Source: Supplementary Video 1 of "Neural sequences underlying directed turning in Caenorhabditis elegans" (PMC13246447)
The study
The authors record how C. elegans move while navigating odour gradients, image calcium across the brain in freely moving animals, and perturb specific neurons to test their part in the behaviour.

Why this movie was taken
It illustrates the animal's movement during a brain-wide recording. It shows one 1-day-old adult, free to crawl on agar between a slide and coverslip, in the near-infrared (NIR) behaviour channel. Whole-brain imaging strains carry pan-neuronal nuclear GCaMP7f and TagRFP plus NeuroPAL colours, with lite-1 and gur-3 null mutations, but no fluorescence is shown here. The exact strain and whether odour was present are not stated for this clip. Single greyscale panel. Text at upper left gives NIR and confocal counters, X and Y position, velocity, head angle, worm curvature and a reversal-state flag; a word at lower right names the movement state. The stage tracks the animal. Playback is marked 2x speed; no scale bar.

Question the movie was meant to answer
How do the direction of movement and the body posture of a freely crawling worm change over time?

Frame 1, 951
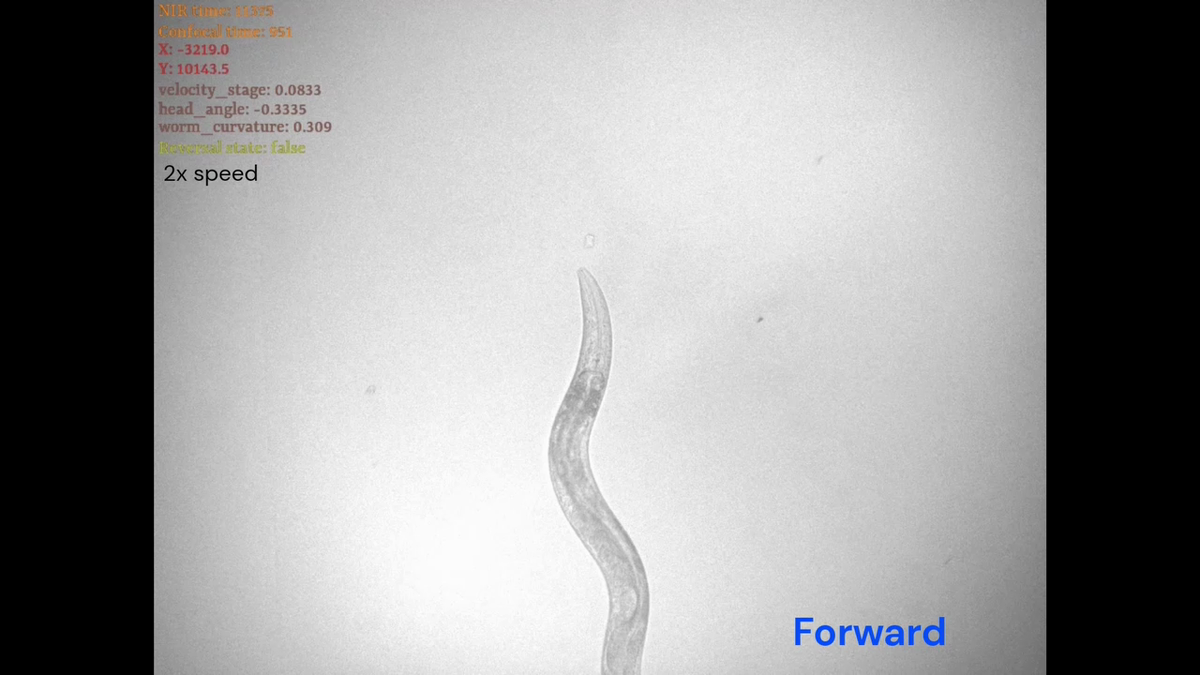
The animal is an adult *C. elegans* crawling by dorsoventral undulation. Because it lies on its side on the agar, dorsal and ventral bends appear as a flat wave. Known circuitry explains how such a wave is made: motor neurons excite body-wall muscle on one side while GABAergic neurons relax the other, and proprioception helps pass each bend along the body. B-type motor neurons, with AVB input, drive forward crawling, when bends travel from head to tail. A-type neurons, recruited by AVA, drive reversals with the wave running tailward to headward. Head motor neurons such as SMD and RMD swing the head and help set the heading.

The movie will probe how this system switches direction and reshapes posture over time. No neural activity is displayed, so any circuit assignment here is inference.

The worm is now in a forward run, labelled as such with positive velocity (0.0833, units not given) and no reversal flag. Its tapered head, containing the pharynx, leads and curves gently to one side (head angle −0.3335). Behind the pharynx, the darker, granular intestine begins, and the trunk bends in alternating directions, as expected for a crawling wave. The tail is out of view, and one frame cannot show which way the wave travels.

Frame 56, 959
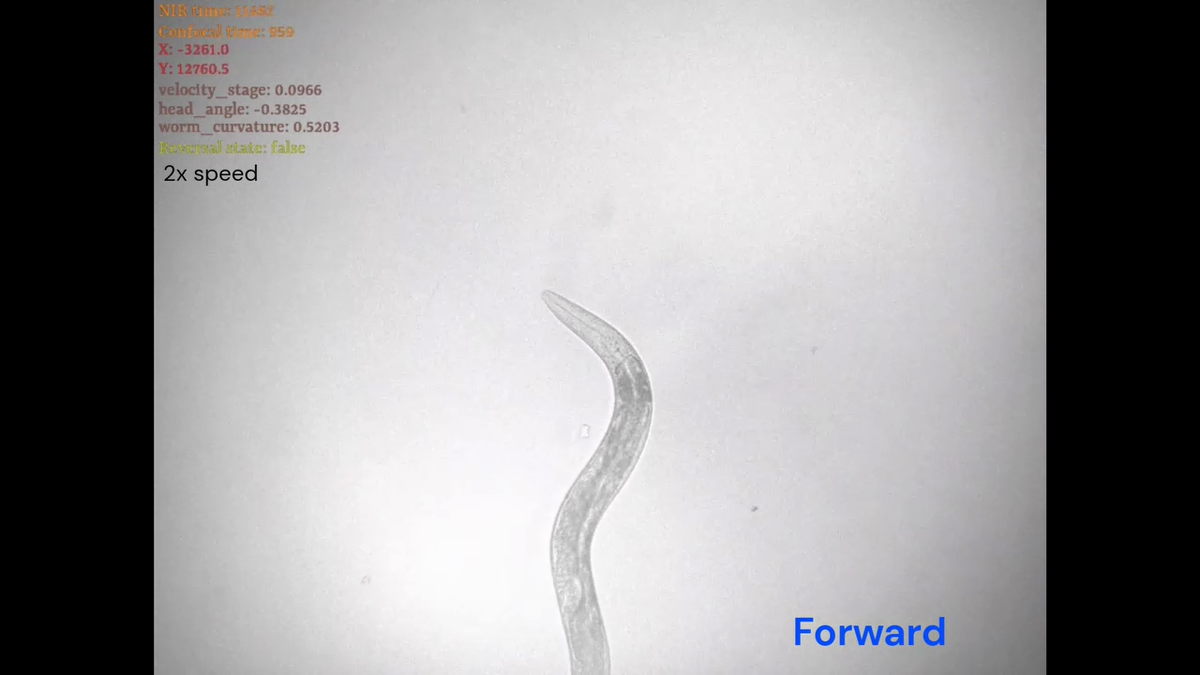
The worm keeps crawling forward, and the wave direction is now clear: bends start at the head and pass toward the tail. The head swings from one side to the other and back (head angle −0.33, to +0.44, to −0.60, now −0.38). The bend it made on the first swing moves from the neck past the front of the intestine into the trunk, while the opposite bend forms behind the pharynx. Relative to a particle on the agar, the travelling bend stays nearly in place as the body slides through it, so its push becomes progress with little slip.

Velocity dips to 0.052 early on, then reaches 0.097 with no reversal. Net travel is almost straight, because the two head swings largely cancel. This fits alternating dorsal and ventral head-muscle drive, probably from SMD and RMD, with B-type motor neurons relaying each bend backward. Curvature rises to 0.52 as the latest bend deepens, but one deep bend does not establish a turn.

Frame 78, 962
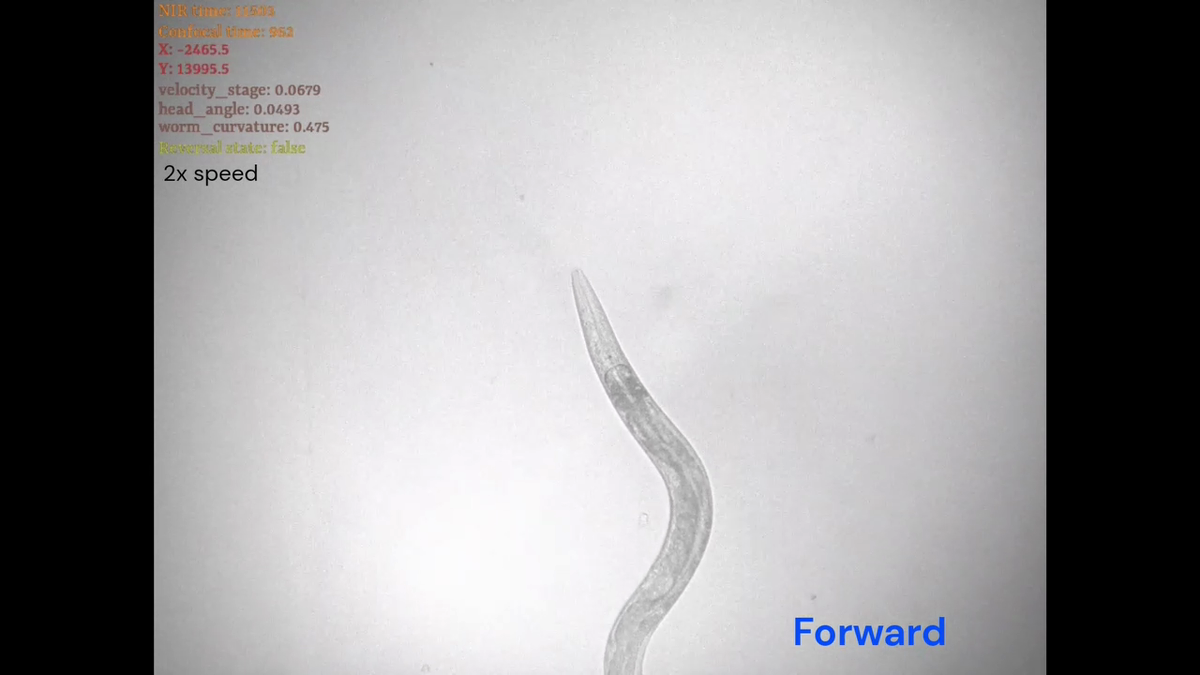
The worm stays in its forward run but slows, passing its last deep bend back while the head recentres. The bend that sat at the front of the intestine now lies well behind it in the trunk. Against the same agar particle, that bend drifts only slightly tailward while the body slides forward through it, so most of the wave still becomes progress, with a little slip.

The head unbends quickly at first (head angle −0.38 to about 0), then lingers near the midline. By the end, it tilts slightly to the other side of the neck, the start of a shallow opposite bend. The head muscles have probably released the contracted side without yet driving the other strongly, while B-type motor neurons keep relaying the older bend.

Velocity falls from 0.097 to 0.068 and curvature eases to 0.475. The curvature did not build into a turn. The slowing could be ordinary variation within the run or the approach of a state change; speed alone cannot separate them.

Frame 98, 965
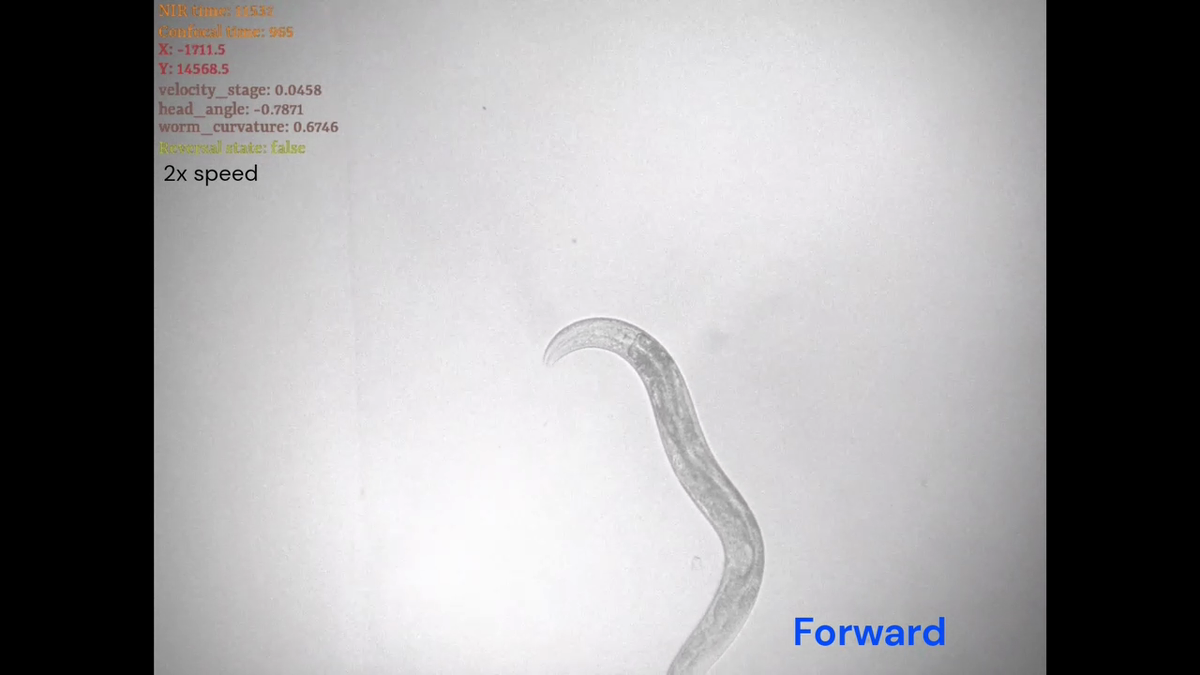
The worm stays in forward movement but drives its head into a much deeper bend, probably beginning to steer. The head crosses the midline and swings fastest early on, then keeps tightening more slowly (head angle +0.05 to −0.79), until the nose points partly back toward the tail. This bend is on the same side as the one still in the trunk, and the opposite bend between them stayed shallow. The swings that largely cancelled earlier are therefore now biased to one side.

Against the agar particle, the front of the intestine still advances while the trunk bend stays nearly fixed, so the body pushes forward behind the curling head. Velocity falls to 0.046 as curvature climbs to 0.67, with no reversal.

Strong, prolonged contraction of one side's head and neck muscles would explain this. SMD neurons, known to sustain head bends, are plausible drivers. Whether the body follows into a turn, or the head swings back or a reversal begins, is still open.

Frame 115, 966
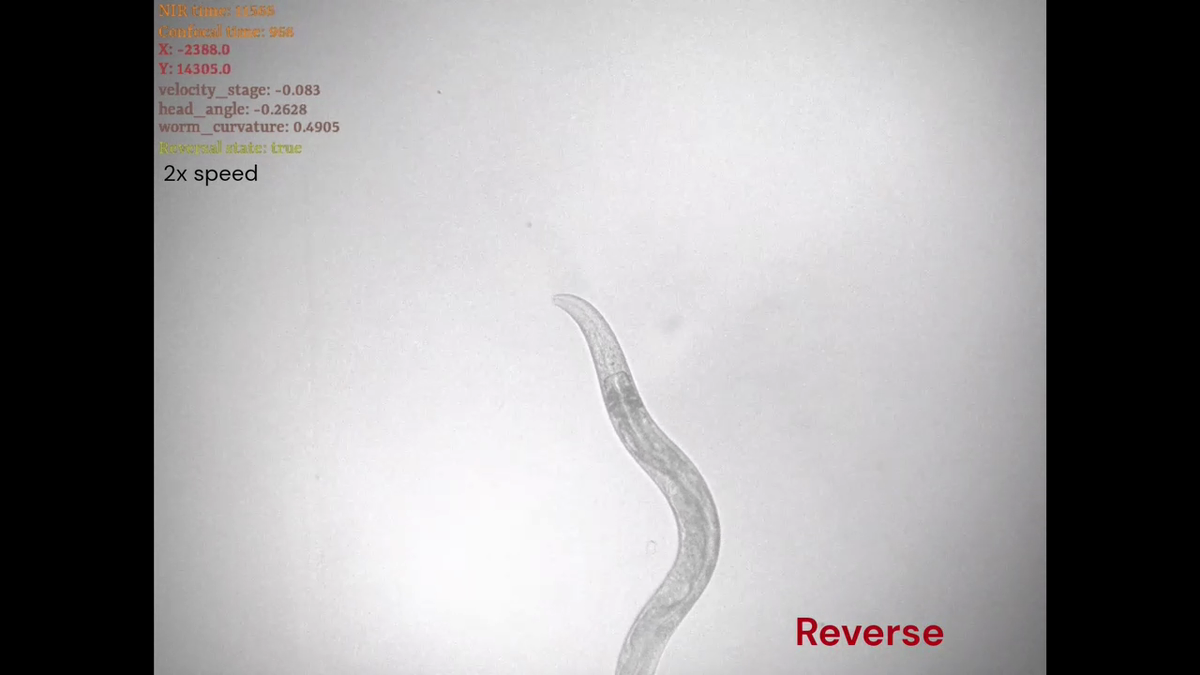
The worm has switched from forward crawling to a reversal, so the deep head bend did not become a completed forward turn. The head opens slightly while the body almost stops, and the worm then slides backward. Velocity goes from +0.046 to −0.019, where the reversal flag turns on, then to about −0.09.

Relative to the agar particle, the front of the intestine retreats while the trunk bend stays nearly fixed. The body slips tailward through that bend, so along the animal the wave now runs headward. The neck bend, once at the pharynx-intestine junction, now lies near the nose. Head angle eases unevenly (−0.79, −0.52, −0.62, −0.26) and curvature falls from 0.67 to 0.49. After the first opening, much of this comes from the head being drawn back along its track, not only from head muscles relaxing.

A-type motor neurons have probably taken over from B-type. In other work they oscillate on their own and can drive backing without premotor neurons, while AVA input regulates when reversals start and last (PMC5780044). The earlier slowing preceded this switch, but its trigger, sensory or spontaneous, is unknown.

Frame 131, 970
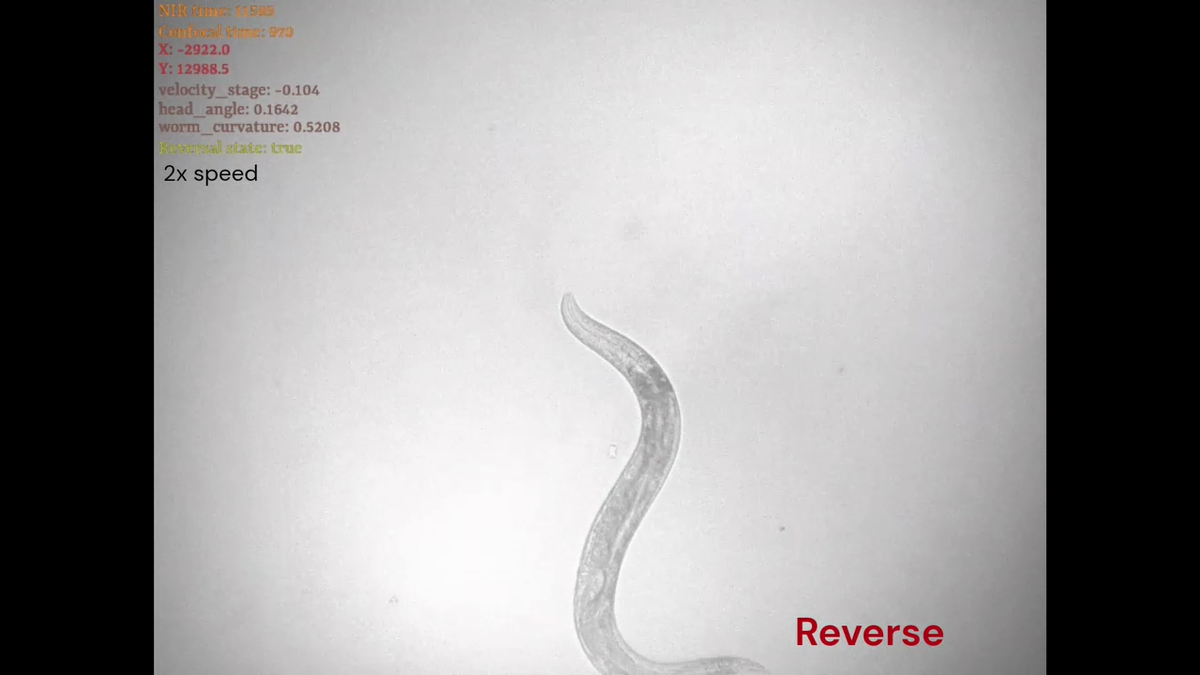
The worm sustains its reversal, and backward speed rises from 0.083 to 0.125 before easing to 0.104, slightly above the fastest forward reading so far. The backward wave is now well organised. Beside the agar particle, the trunk bend stays nearly fixed while the intestine slides back into it, so this bend has moved headward to just behind the pharynx.

The old neck bend runs off at the nose and the head straightens. A shallow opposite bend then reaches the head and becomes more pronounced, turning head angle from −0.26 to +0.32, then +0.16. Since the nose roughly retraces the body's earlier track, this is probably mostly the arriving wave, perhaps deepened by head muscles, rather than a new steering swing.

A strong bend comes into view in the hind body, where the worm is backing sideways. In other studies, A-type motor neurons along the body act as a chain of phase-coupled oscillators; posterior ones usually lead, and AVA input regulates them (PMC5780044). They could have made this bend, but its origin was out of view.

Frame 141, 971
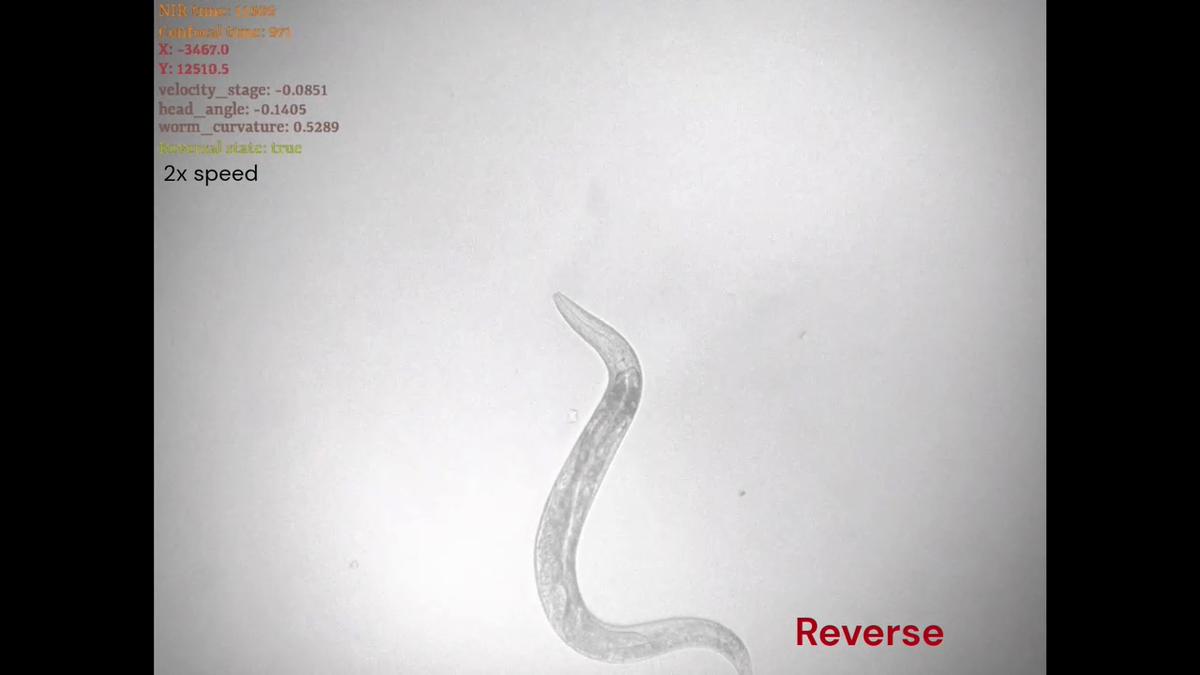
The worm continues its reversal, a little slower (backward speed 0.104 to 0.085), and the same wave keeps passing headward. Beside the agar particle, the trunk bend holds its place while the front of the intestine slides back into it, so this bend now sits at the pharynx-intestine junction. The shallow opposite bend runs out at the nose and the head straightens, taking head angle from +0.16 to −0.14. This gradual change supports the earlier view that the head mostly inherits the arriving wave, with no sign yet of a separate steering swing.

The hind bend moves headward too: a clear oval structure in the mid-body, probably an egg or part of the gonad, slips back toward it. Behind it, more of an opposite bend comes into view, so alternating bends span the visible body. That fits A-type motor neurons still being driven by AVA, probably at slightly lower output. Curvature barely changes (0.52 to 0.53), and one modest slowing does not show that the reversal is ending.

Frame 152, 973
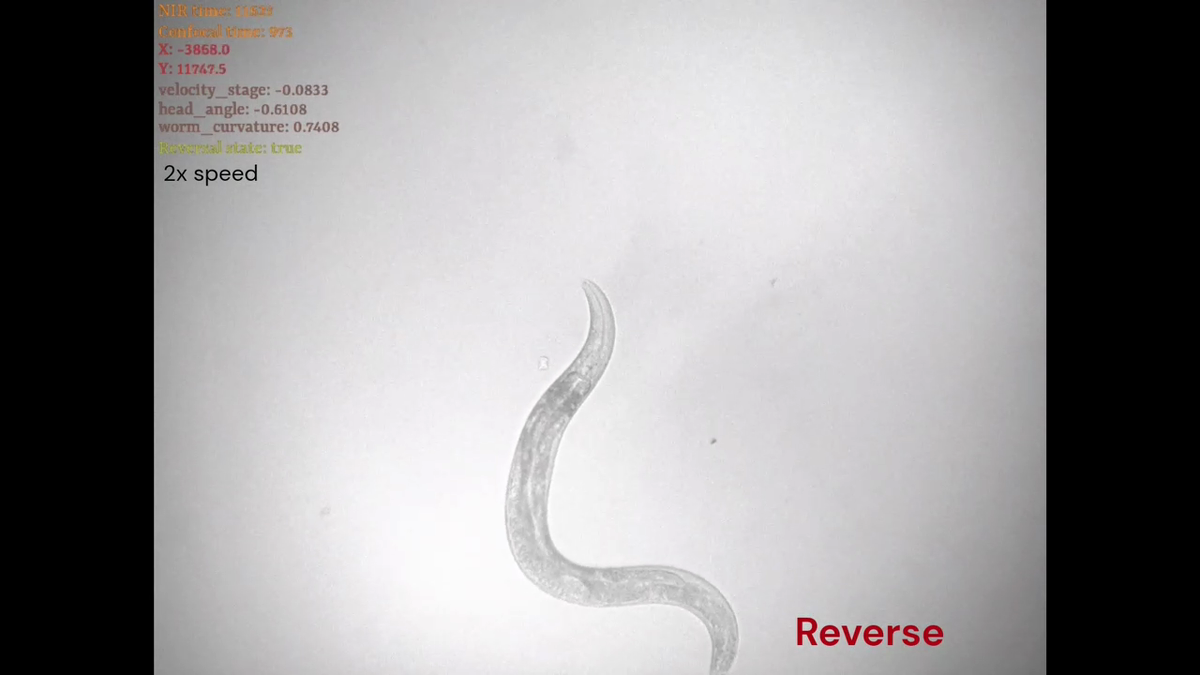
The worm continues its reversal at nearly steady backward speed (0.085, then 0.092, then 0.083), so the slight slowing seen before did not end it. The bend at the pharynx-intestine junction holds its place beside the agar particle while the intestine slides back past it, and the pharynx now occupies the bend. The nose draws back close to the neck's earlier track. The climb in head angle from −0.14 to −0.61 is therefore probably mostly the wave reaching the head, although head muscles could be tightening it. SMD is not an obvious driver here: in another study, silencing it reduced head bending only during forward movement (PMC7014571).

The clear oval structure passes back through the next bend, and more of the opposite bend emerges behind it. This ordered headward wave fits sustained AVA and A-type drive, with proprioceptive coupling probably keeping the bends in sequence. Curvature reaches 0.74, its highest reading so far, yet the worm is still backing up: strong bending alone does not mark a turn.

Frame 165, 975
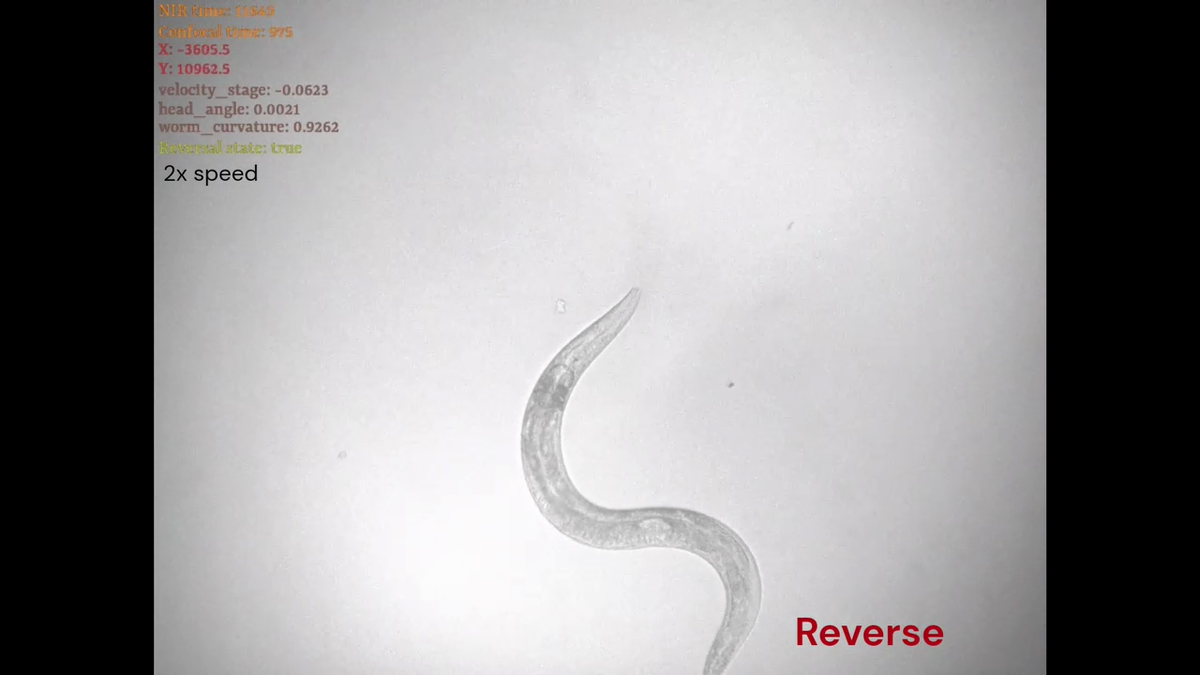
The worm keeps reversing but slows (backward speed 0.083 to 0.057, then 0.062), while its head straightens more than simple backing would explain. Relative to the agar particle, the trunk bend and hind bend stay nearly fixed as the front of the intestine and the clear oval structure slide back through them. The headward wave therefore persists, probably still driven by AVA and A-type motor neurons.

The nose does not quite retrace the neck's earlier track. It swings toward the outer side of the old head bend, quickly at first and then more slowly, taking head angle from −0.61 to about 0. Head muscles are thus probably adding their own movement, by releasing the bent side or contracting the opposite side. In touch-evoked reversals, worms suppress exploratory head movements (PMC3614513), so that suppression looks incomplete here. RMD or other head motor neurons could drive the swing; SMD is less likely if it contributes to head bends mainly during forward crawling.

This movement carries the head toward the inside of the trunk bend, so the front half forms a broader arc as curvature rises to 0.93. That could prepare a turn, but with velocity still negative, no turn or forward restart has occurred.

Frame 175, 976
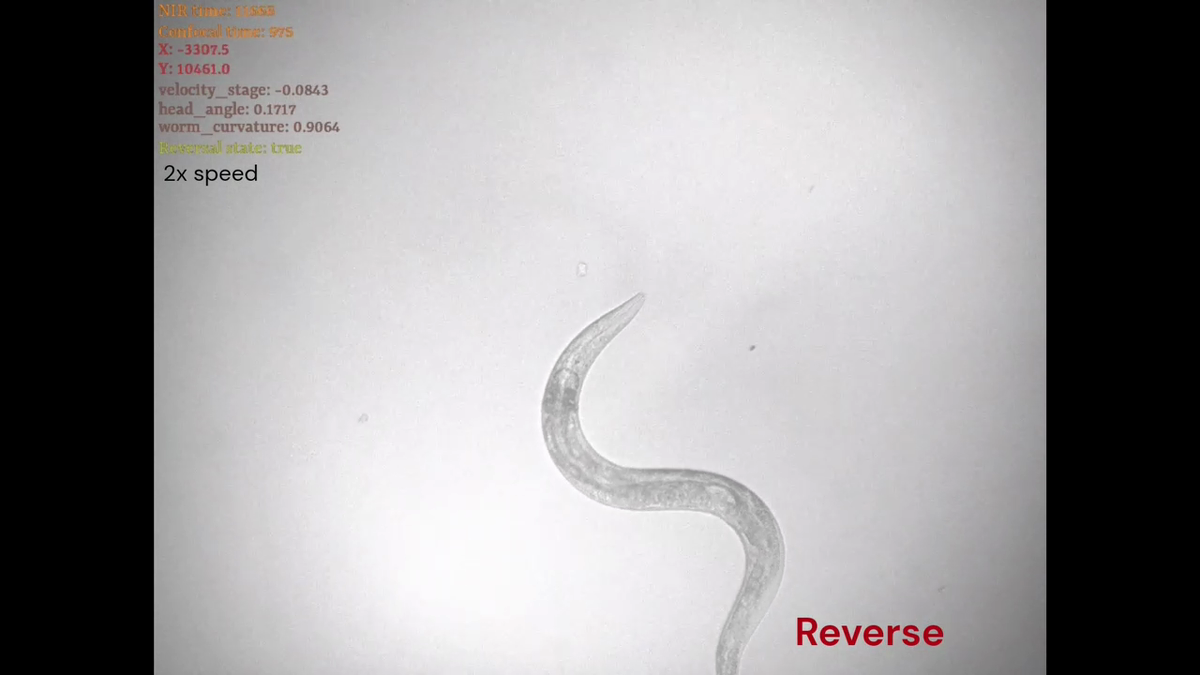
The worm keeps reversing and regains some backward speed (0.062 to 0.084), so the preceding dip did not mark the end of this backward run. Beside the agar particles, the trunk and hind bends stay nearly fixed. The front of the intestine backs into the trunk bend and the clear oval structure into the hind bend, with little slip. AVA and A-type motor drive probably still dominates.

The head now curves slightly to the same side as the trunk bend (head angle 0.00 to +0.17). Much of this is expected as the headward wave reaches the neck, but the nose withdraws a little to the inside of the neck's earlier track. Head muscles are thus probably still adding a small bias, perhaps through RMD or other head motor neurons, though more gently than in the previous interval. The front half keeps its broad arc and curvature barely changes (0.93 to 0.91). This posture could precede a turn, but the body is still simply backing along its path.

